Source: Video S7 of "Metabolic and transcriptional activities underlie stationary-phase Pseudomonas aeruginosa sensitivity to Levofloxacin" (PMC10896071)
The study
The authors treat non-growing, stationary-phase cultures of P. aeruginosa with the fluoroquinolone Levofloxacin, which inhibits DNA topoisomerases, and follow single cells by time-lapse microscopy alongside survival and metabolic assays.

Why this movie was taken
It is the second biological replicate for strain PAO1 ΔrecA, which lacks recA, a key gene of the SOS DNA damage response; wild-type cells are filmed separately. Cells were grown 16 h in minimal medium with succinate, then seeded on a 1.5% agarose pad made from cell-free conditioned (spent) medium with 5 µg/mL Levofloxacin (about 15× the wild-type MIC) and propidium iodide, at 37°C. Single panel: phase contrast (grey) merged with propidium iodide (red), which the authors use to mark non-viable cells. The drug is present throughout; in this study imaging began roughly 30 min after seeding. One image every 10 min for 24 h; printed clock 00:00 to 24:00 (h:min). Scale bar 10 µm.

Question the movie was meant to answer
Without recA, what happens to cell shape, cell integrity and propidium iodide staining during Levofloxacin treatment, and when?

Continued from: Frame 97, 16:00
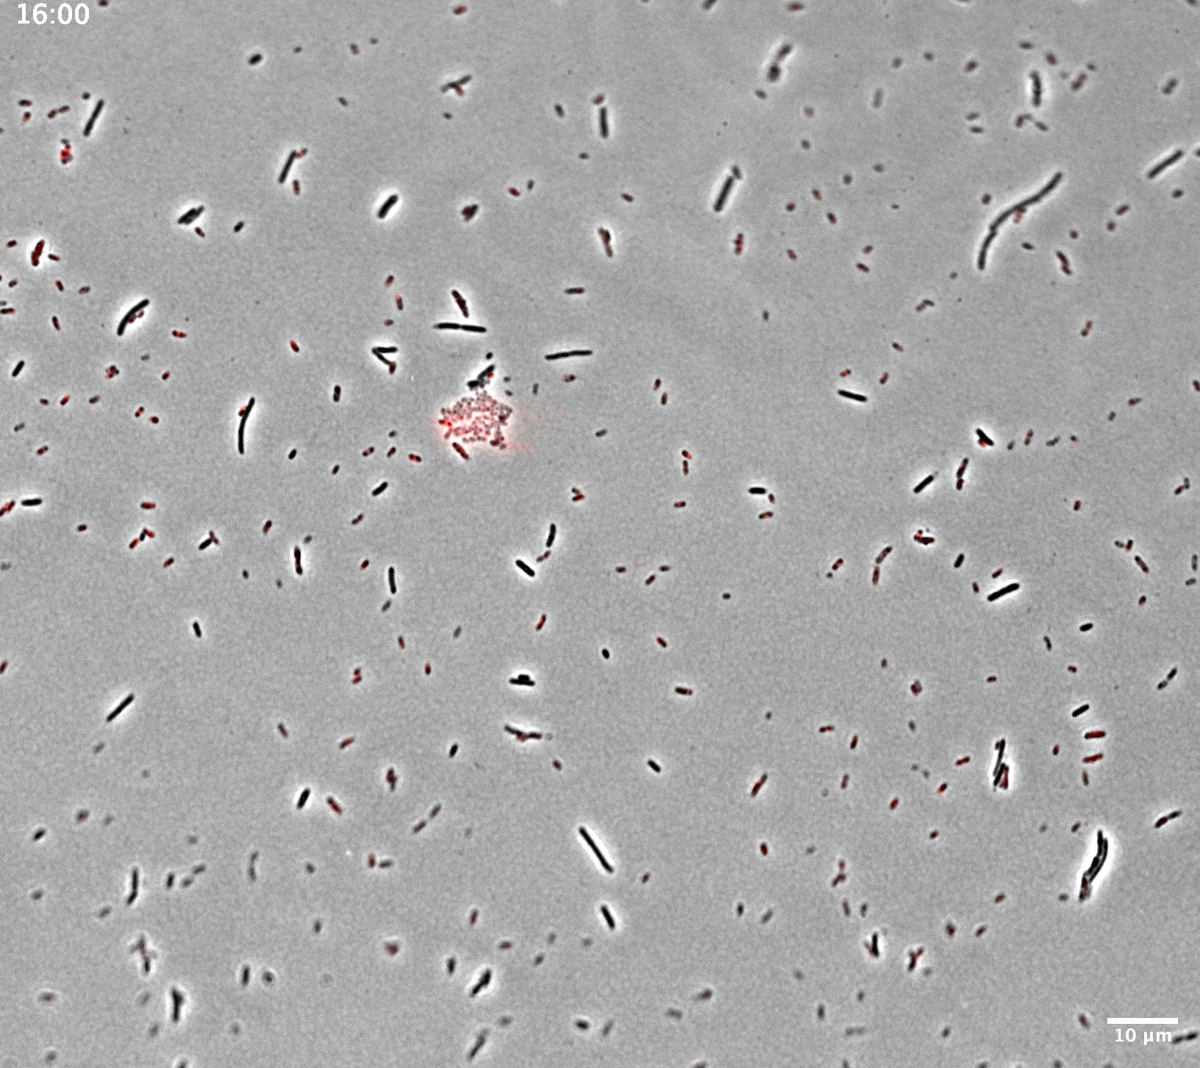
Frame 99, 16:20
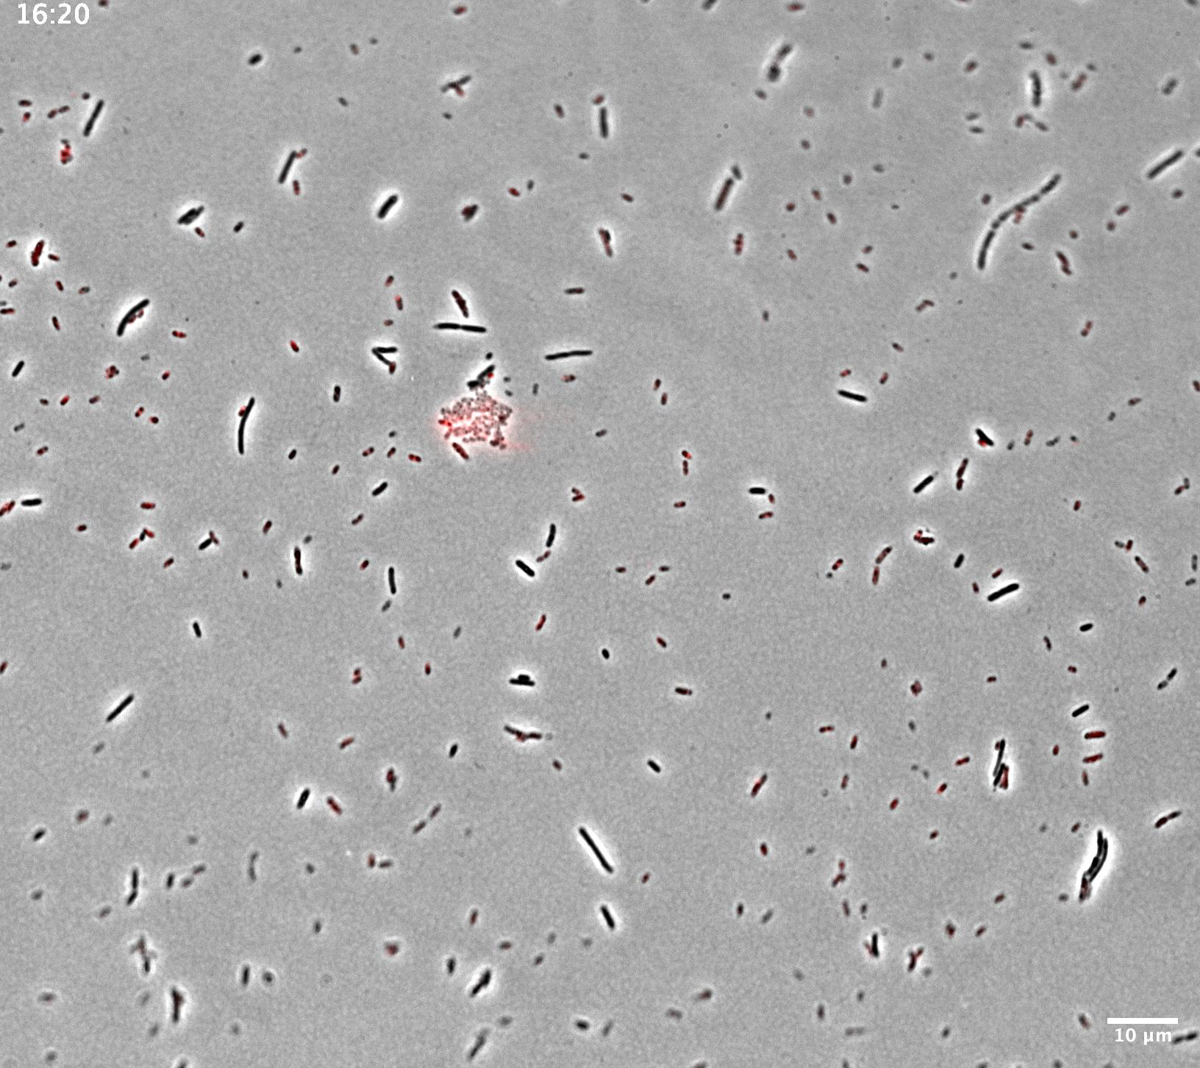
The longest filament, which had excluded propidium iodide for 16 hours, now appears to be failing, but only along part of its length. Between 16:00 and 16:20 the part above the notch becomes paler and thinner and breaks up into a row of dark segments with narrow gaps, losing about a third of its dense area. The roughly 6 µm part below the notch stays almost as dense as before, and the overall length and curve hold. Turgor and cytoplasm are probably being lost, with the remaining contents pulling into blocks inside a wall that still holds. Because the loss stops at the notch, the two parts probably have separate cytoplasms, which favours a completed septum there; the many narrow gaps above it are better explained by retracting contents. The dye signal along the filament is not yet clear, so barrier loss is likely but unproven.

An elongated rod to the filament's left also looks thinner, with a weak propidium iodide signal by 16:20. Most other long rods keep their length and exclude the dye, so failure remains cell by cell, without visible bursting.

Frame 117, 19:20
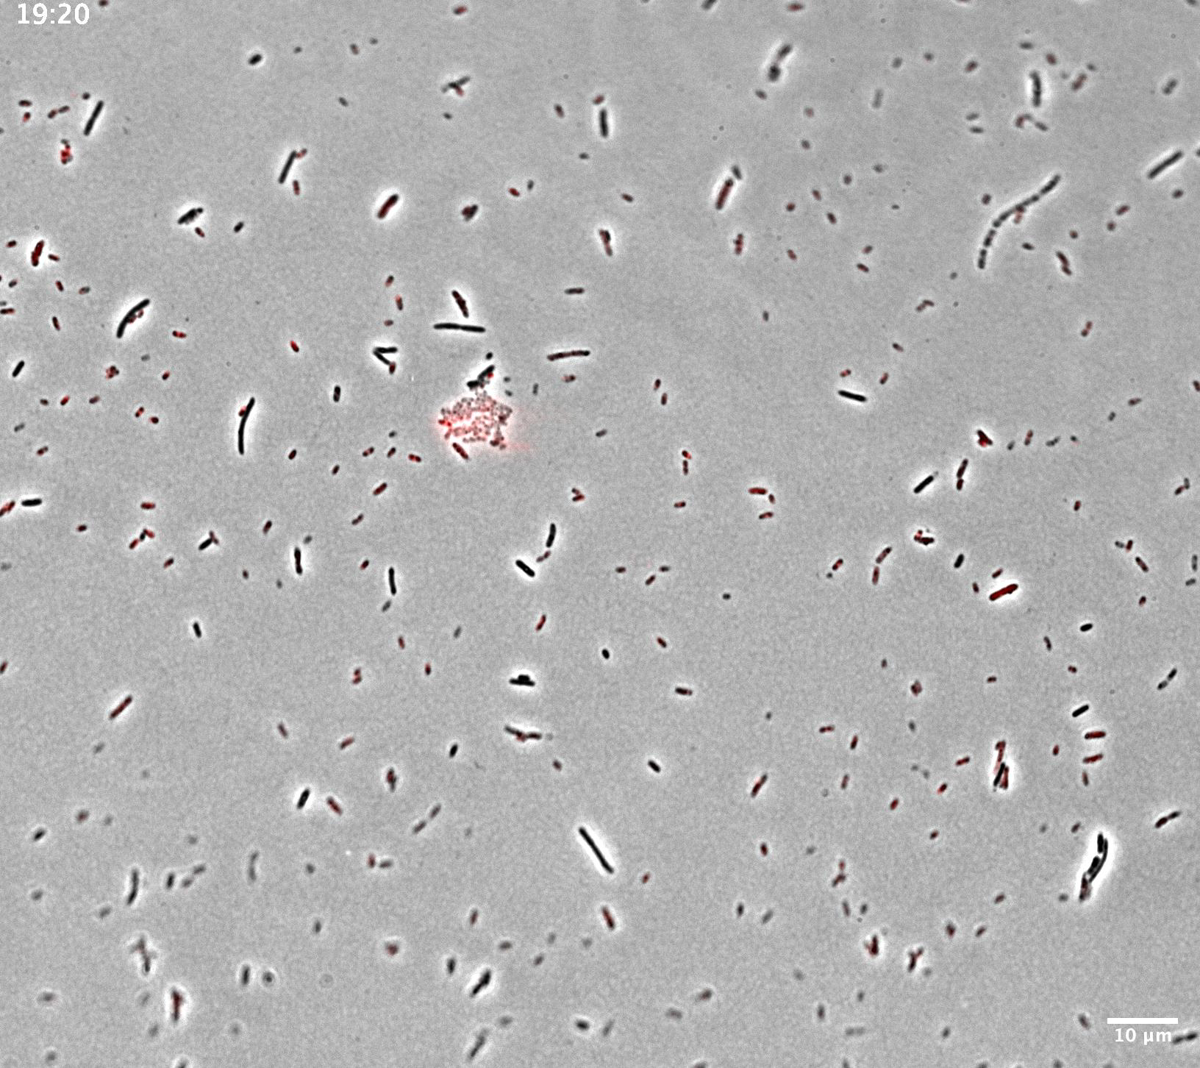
Barrier loss now reaches many of the survivors, including rods that elongated early, while I see no further growth worth noting. The stout rod right of centre (about 5 µm) takes up propidium iodide within ten minutes at 16:40, and a shorter rod nearer the middle by 16:50. In the long rod at lower left the cytoplasm shrinks from about 5.5 to 4.8 µm by 17:40, regains its full length by 18:00 and stains at 18:20, the same order as in earlier deaths. Between about 18:20 and 19:20 the thick rod above and left of the clump, the slender rod to the clump's upper right and a short rod below the long lower-centre cell also stain. Surviving 16 hours therefore did not make these cells safe; slow energy loss or accumulating unrepaired DNA damage could underlie such late failure.

In the long filament, the part below the notch now segments too, at about 17:30, more than an hour after the upper part, and its length is unchanged. Such a delay is hard to explain in one shared cytoplasm, so this was probably two cells joined end to end, each retracting inside a durable wall. They still lack clear propidium iodide signal, perhaps because little DNA remains, so absence of stain need not mean viability. Several other long rods stay dark and intact, and nothing visibly bursts.

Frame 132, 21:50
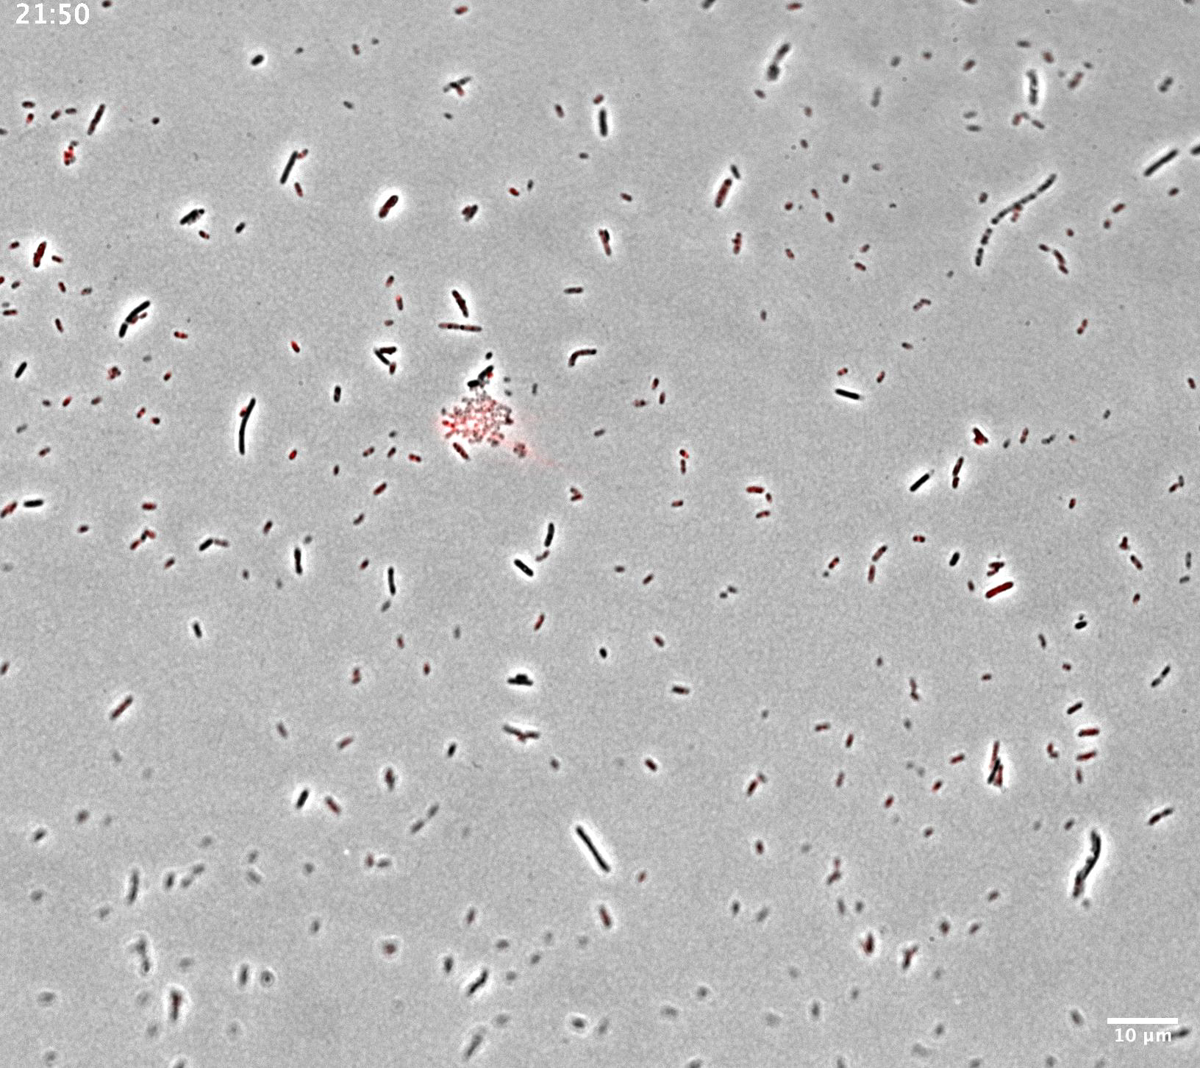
Cells that survived this long are still losing their barrier one at a time, with no sign of renewed growth. The constricted rod just above the clump fails next: it stains weakly by 19:50, its contents are segmented by about 20:00, and by 20:40 it is nearly 1 µm shorter. Like the long filament, it probably loses turgor and its cytoplasm pulls into blocks. A compact rod at the right also shrinks and takes up propidium iodide, by about 20:40.

The dead bodies also yield mechanically. The slender rod to the clump's upper right, already permeable, bends into a hook between 20:10 and 20:40. Without turgor its wall may no longer hold it straight, although a break at an unfinished septum is possible. The clump loosens: a fragment leaves it, and a propidium iodide-stained streamer trails away from its edge, probably DNA spilled from dead cells. A small stained group drifts about 10 µm, probably carried passively.

The long lower-centre rod, though narrower at its middle, and several others still exclude dye, so the population's failure remains incomplete, and nothing visibly bursts.

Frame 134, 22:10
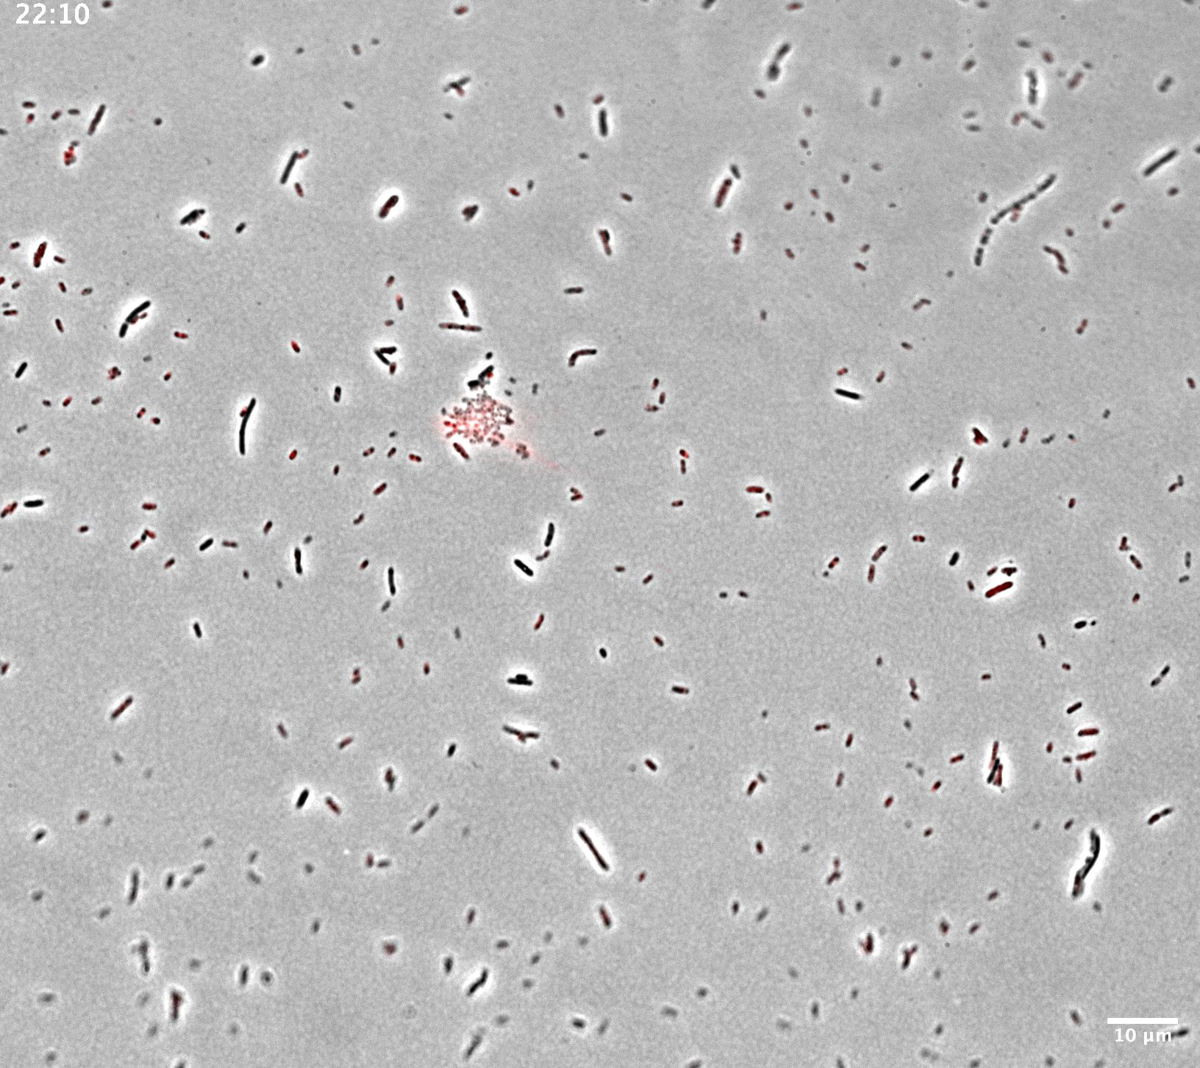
No cell grows in these 20 minutes, and the long lower-centre rod, among the last elongated survivors, begins to fail: faint propidium iodide appears along it at 22:00 and its dense body shortens from nearly 8 to about 7.5 µm. The others do not clearly change.

Most of the visible movement is passive. Left of centre, a pale, stained body swings away from a dark rod that still excludes dye, and the gap widens by 22:10. A small pale body right of centre moves past its stationary neighbour, and a small dark body at right slides around a compact rod that stays put. These bodies travel the same way, and some were already moving before this interval, so slow flow in the liquid film on the pad probably carries loose cells and remnants past attached ones. Such separations are therefore not late divisions. They differ from the early lower-right division, where growing rods parted at mid-length and the daughters then fared differently.

The long left rod stays dark and unchanged, and the segmented long filament keeps its length, so dead walls still outlast their membranes.

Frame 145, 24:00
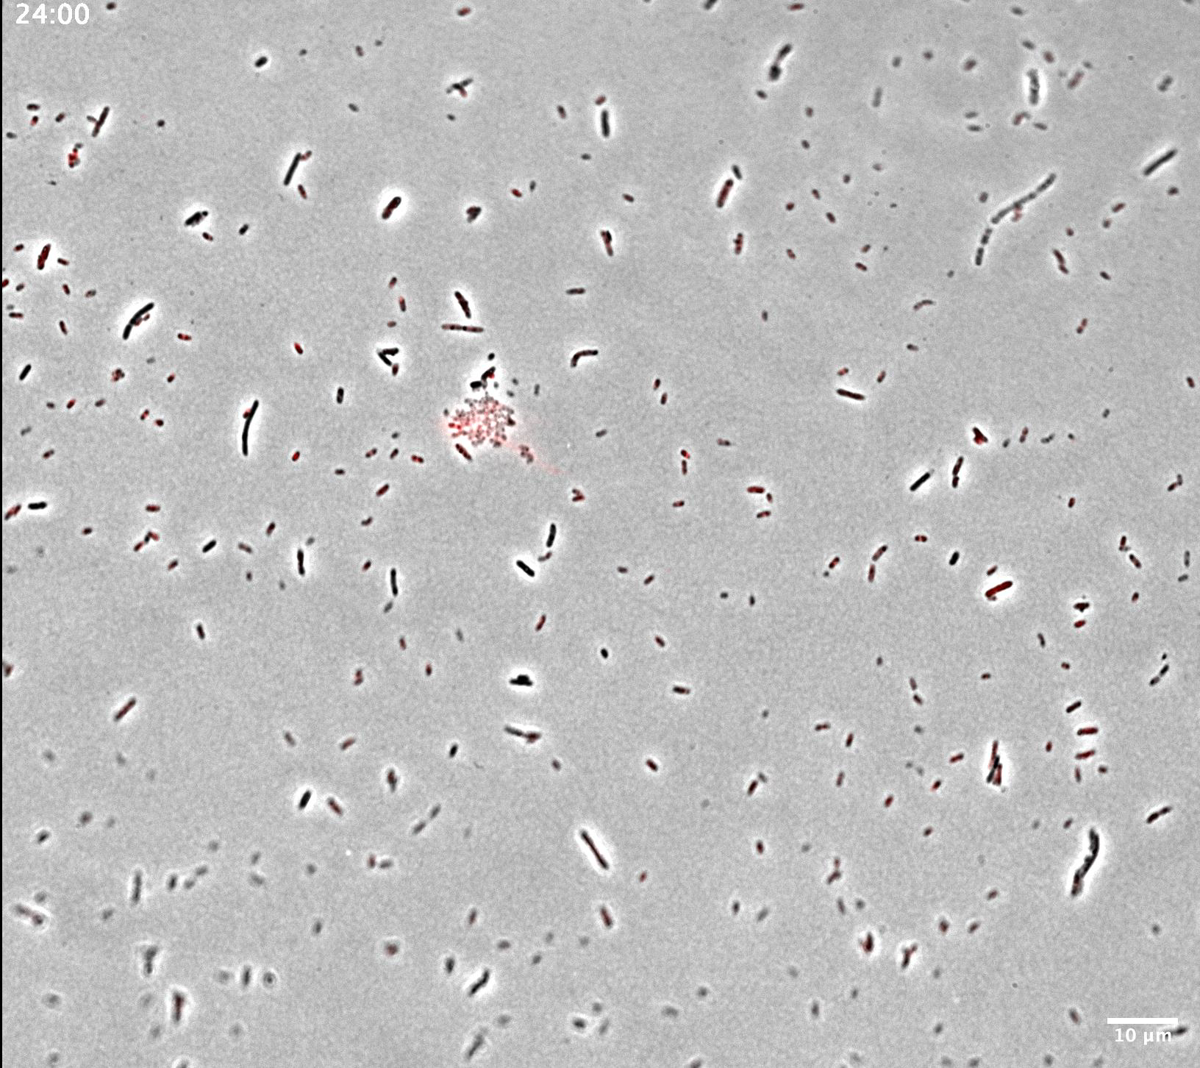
Barrier loss continues to the end of the day, still one cell at a time and with no return of growth. The roughly 4 µm rod right of the clump had its cytoplasm drawn back from one pole; by about 23:00 this fills the wall again but is paler, and dye enters by 24:00, the same sequence as in earlier deaths. A compact rod at right stains at 22:30, and one left of centre weakly by 24:00. The long lower-centre rod, faintly stained since 22:00, narrows in its middle and shortens to about 6.5 µm.

Small groups still shift passively: dark cells beside a stained rod at right drift about 10 µm. The already permeable hooked cell stays in one piece with its bend unchanged, so its wall holds the new shape and softening fits better than a broken junction.

Over 24 hours, ΔrecA cells could lengthen and sometimes divide without SOS, then mostly stopped and lost their barrier asynchronously, without visible bursting. Several rods, including the long left one, still exclude propidium iodide. Whether they could recover is untested, because the drug was never removed.

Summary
Levofloxacin traps topoisomerases on cut DNA. Without RecA, cells can neither repair breaks by homologous recombination nor induce SOS. At 00:00 roughly half of these stationary-phase cells already carried propidium iodide. Many of the rest resumed envelope growth: rods lengthened by 01:00, and by 04:00 about a third of them had nearly doubled and one pair had divided into four. By 07:00 growth had narrowed to a minority, including a filament that reached about 18 µm, and by 10:00-13:00 it had nearly stopped. This could reflect exhausted nutrients or DNA damage blocking transcription.

Barrier loss ran throughout, one cell at a time, first in compact rods and some elongated ones, later mainly in cells that had elongated, and it reached many survivors between 16:00 and 19:20. In several cells the cytoplasm drew back from a pole for minutes to hours while dye stayed out; often it then refilled the wall, and dye entered, usually within 10-50 minutes. Failing cells thinned, crumpled or segmented, but their walls lasted. I saw no bursting. At 24:00 several rods, including the long left one, still excluded the dye.

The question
Shape: about half of the initially unstained ΔrecA cells elongate, mostly within 4-7 hours (compare 00:00 and 07:00); a few become very long and some divide; the rest barely change. Integrity: single cells fail abruptly, often after their cytoplasm has shrunk inside the wall, without visible lysis (09:00, 13:40, 18:20). Staining: about half are positive at the start, and new cells stain asynchronously until 24:00, well after growth stops. Of the initially unstained cells that could be followed, about a quarter had stained by 16:00 and about half by 24:00.

The starting stain is not a clear *recA* trait: a wild-type replicate also begins about half stained, while the other replicate of this mutant begins near one in eight. Wild-type cells elongate too. The drug's effect cannot be judged without untreated ΔrecA cells. Early stain fades and some collapsed cells stain weakly, so propidium iodide probably undercounts death. Recovery was not tested.

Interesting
1. A filament reached about 18 µm without RecA-dependent SOS. A notch appeared by 06:00, and the parts on either side broke up more than an hour apart (16:10 and 17:30), so it was probably two cells, the longer about 12 µm. Unsegregated DNA may delay division through nucleoid occlusion. The elongation is certain; the mechanism is a guess. Filming FtsZ and nucleoid reporters, with an untreated ΔrecA control, would test it.

2. Cytoplasm withdrew from a pole, refilled the wall, and only then did dye enter (06:50-09:00, 12:40-13:40, 17:40-18:20). Loss of water followed by inner membrane rupture inside a durable wall would explain it. The order is clear; the cause is not. Membrane dyes, a cytoplasmic fluorescent protein and a periplasmic marker would test it.

3. Similar neighbours failed hours apart, many long after growth stopped. Unequal DNA breaks or energy reserves could set the time of failure. In wild-type *P. aeruginosa*, a Gam break reporter suggests that Levofloxacin survivors mostly avoid breaks rather than repair them (PMC12838390). The same reporter in ΔrecA, with ATP and membrane-potential sensors, could show which predicts failure, and drug washout could show whether unstained survivors regrow.

